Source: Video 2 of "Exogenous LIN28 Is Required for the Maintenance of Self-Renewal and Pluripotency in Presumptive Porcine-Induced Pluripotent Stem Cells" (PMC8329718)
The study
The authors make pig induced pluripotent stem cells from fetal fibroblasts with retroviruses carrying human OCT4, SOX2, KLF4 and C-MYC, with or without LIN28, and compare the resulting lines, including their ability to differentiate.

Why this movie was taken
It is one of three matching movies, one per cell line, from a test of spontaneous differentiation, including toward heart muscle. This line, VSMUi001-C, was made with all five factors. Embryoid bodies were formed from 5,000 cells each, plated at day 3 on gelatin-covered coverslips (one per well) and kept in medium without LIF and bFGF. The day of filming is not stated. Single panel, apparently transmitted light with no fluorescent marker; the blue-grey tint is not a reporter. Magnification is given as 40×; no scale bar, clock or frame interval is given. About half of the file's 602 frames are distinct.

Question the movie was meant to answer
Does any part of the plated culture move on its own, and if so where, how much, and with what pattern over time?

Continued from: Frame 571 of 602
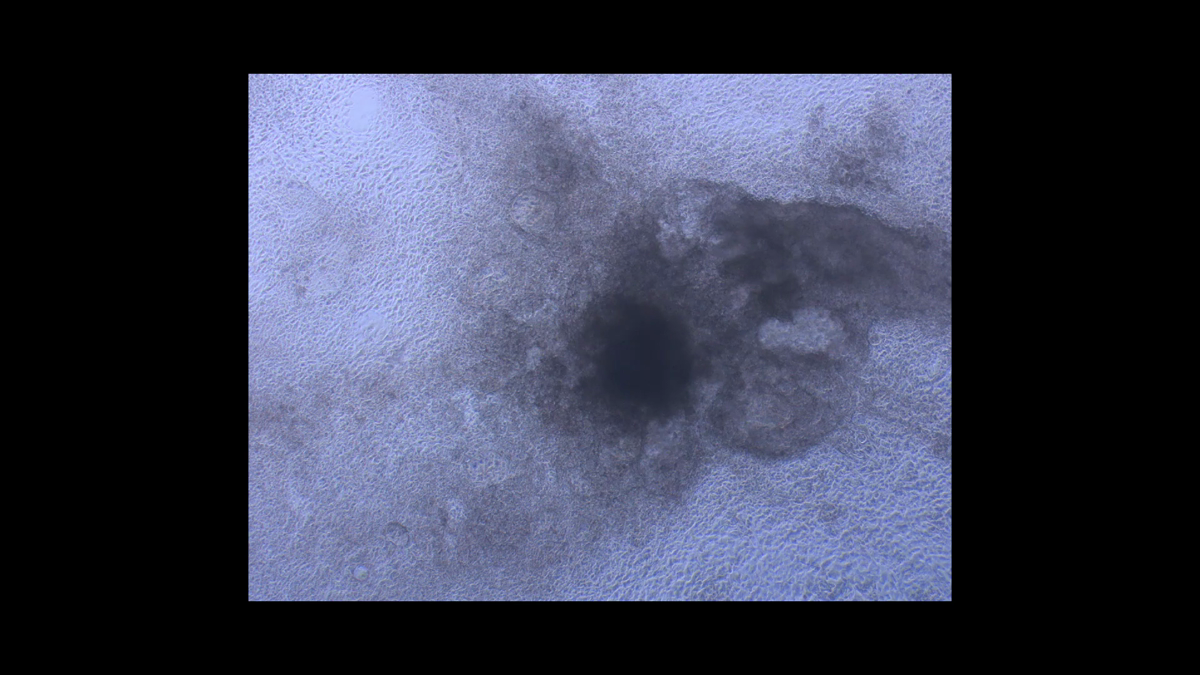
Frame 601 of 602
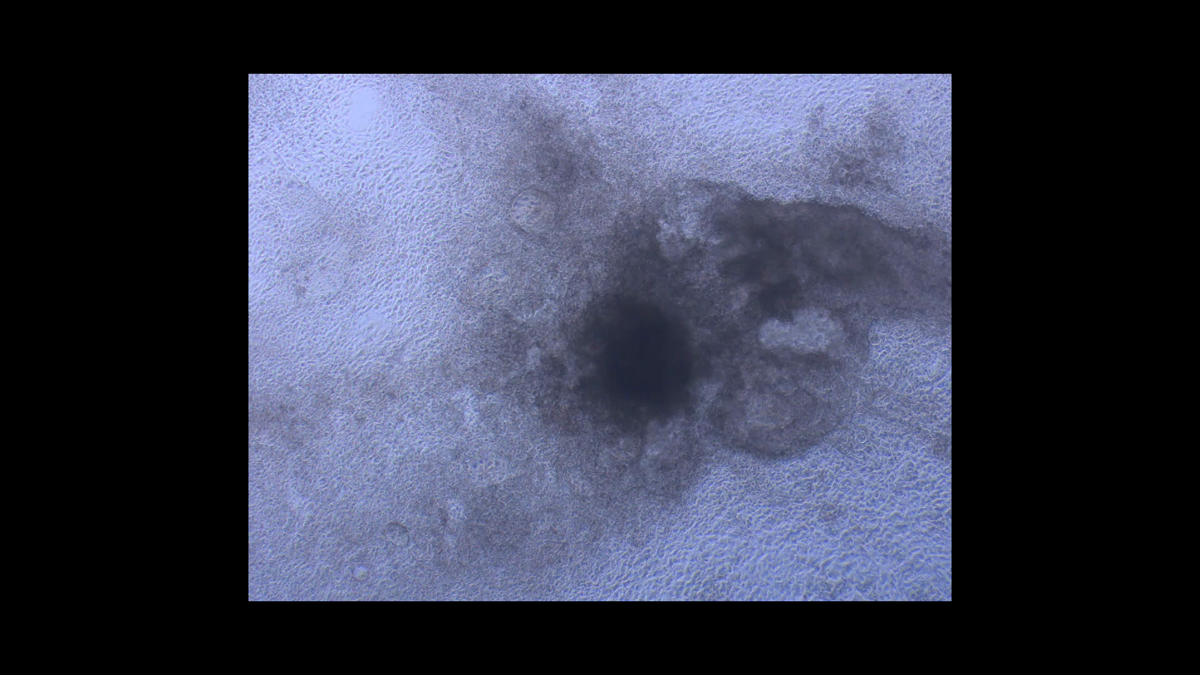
The outgrowth rests to the end. After a small remainder of the last recoil fades, the core, the fold, the patch in the arm and the large pale area hold still through frame 601, and neither site fires. The pause since the core's last beat is within its usual range, so it does not mean that beating has stopped.

Over the movie the core contracted nine times and the patch seven, each with a brief shortening, a quick recoil and a longer rest in the same posture. The core's beats began 66 to 72 frames apart and later became irregular, with intervals of 42, 66 and 48; the patch's were 84 to 96 apart, then 66. Their order and delay kept changing, so they probably have separate pacemakers, while the surrounding sheet remained passive. Cardiomyocytes are the likeliest cause, but movement alone does not identify the muscle.

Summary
The pig embryoid body has attached and spread. Its thick core, lobes and arm sit within a flatter cobblestone sheet anchored to the gelatin. Without LIF and bFGF, cells in other pluripotent lines enter mixed fates, sometimes becoming cardiomyocytes. In these, calcium triggers sarcomere shortening, and gap junctions can spread the impulse while passive tissue is dragged along and recoils.

Here two sites contract repeatedly. The core draws in tissue from all sides: the large pale area's near edge, the rounded lobe, the fold beneath, the far side and the tissue leading to the arm. Then everything springs back. The dense patch in the arm, beside the small cyst, shortens and darkens in its own beats and pulls the connecting tissue the other way. Each beat is brief and followed by a longer rest in the same posture. The sheet stays still, so drift, growth and migration do not explain the movement, and motion in opposite directions on opposite sides of each site rules out a simple focus or compression change.

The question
Yes, part of the culture moves on its own. The core beats nine times, first seen near frames 61, 133, 199, 265, 337, 403, 445, 511 and 559. The patch beats seven times, near 43, 127, 211, 301, 391, 487 and 553. The largest core-driven shifts are only about 1% of the core's width and fade within about one and a half core widths of its centre; the patch's own shifts are similar in size.

The core's intervals are 66 to 72 frames, then 42, 66 and 48. The patch's are 84 to 96, then 66. Both are rhythmic but not strictly regular, and timing is known only to about six frames, because the picture is renewed that often. Contractions last roughly 6 to 18 frames. Without a frame interval the rate in beats per minute cannot be given. The file's legend calls this spontaneous cardiac beating, and short twitches with long rests fit that, but no marker here identifies the muscle.

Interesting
1. The core and the patch keep no fixed delay: the patch has fired just before, just after and midway between core beats, and alone near 487. They probably have separate pacemakers divided by poorly conducting tissue. Confidence is moderate to high that they are not locked together, and moderate about the cause. Regional calcium synchrony also falls in human stem-cell-derived clusters kept on plates (PMC4710702). Calcium or voltage imaging of both sites, with pacing of one, would test for coupling.

2. The pale area's core-facing edge moves first in five core beats, near 61, 265, 403, 445 and 559, before the opposite side and the fold. In the others the rim moves within one image. The impulse may start in that flank, or the tissue there may simply be softer. Confidence is moderate. Fast voltage mapping would separate conduction from stiffness.

3. When patch and core contract together near 133, the tissue between them moves only about a third as far toward the core as in the first beat, and the core's pull does not set off the patch. The layers seem to carry force but not the impulse. Confidence is moderate for the tug-of-war, from one clear case. Cutting the connecting tissue, and staining both sites for cardiac troponin T, connexin 43 and smooth-muscle markers, would test this and identify the muscle.

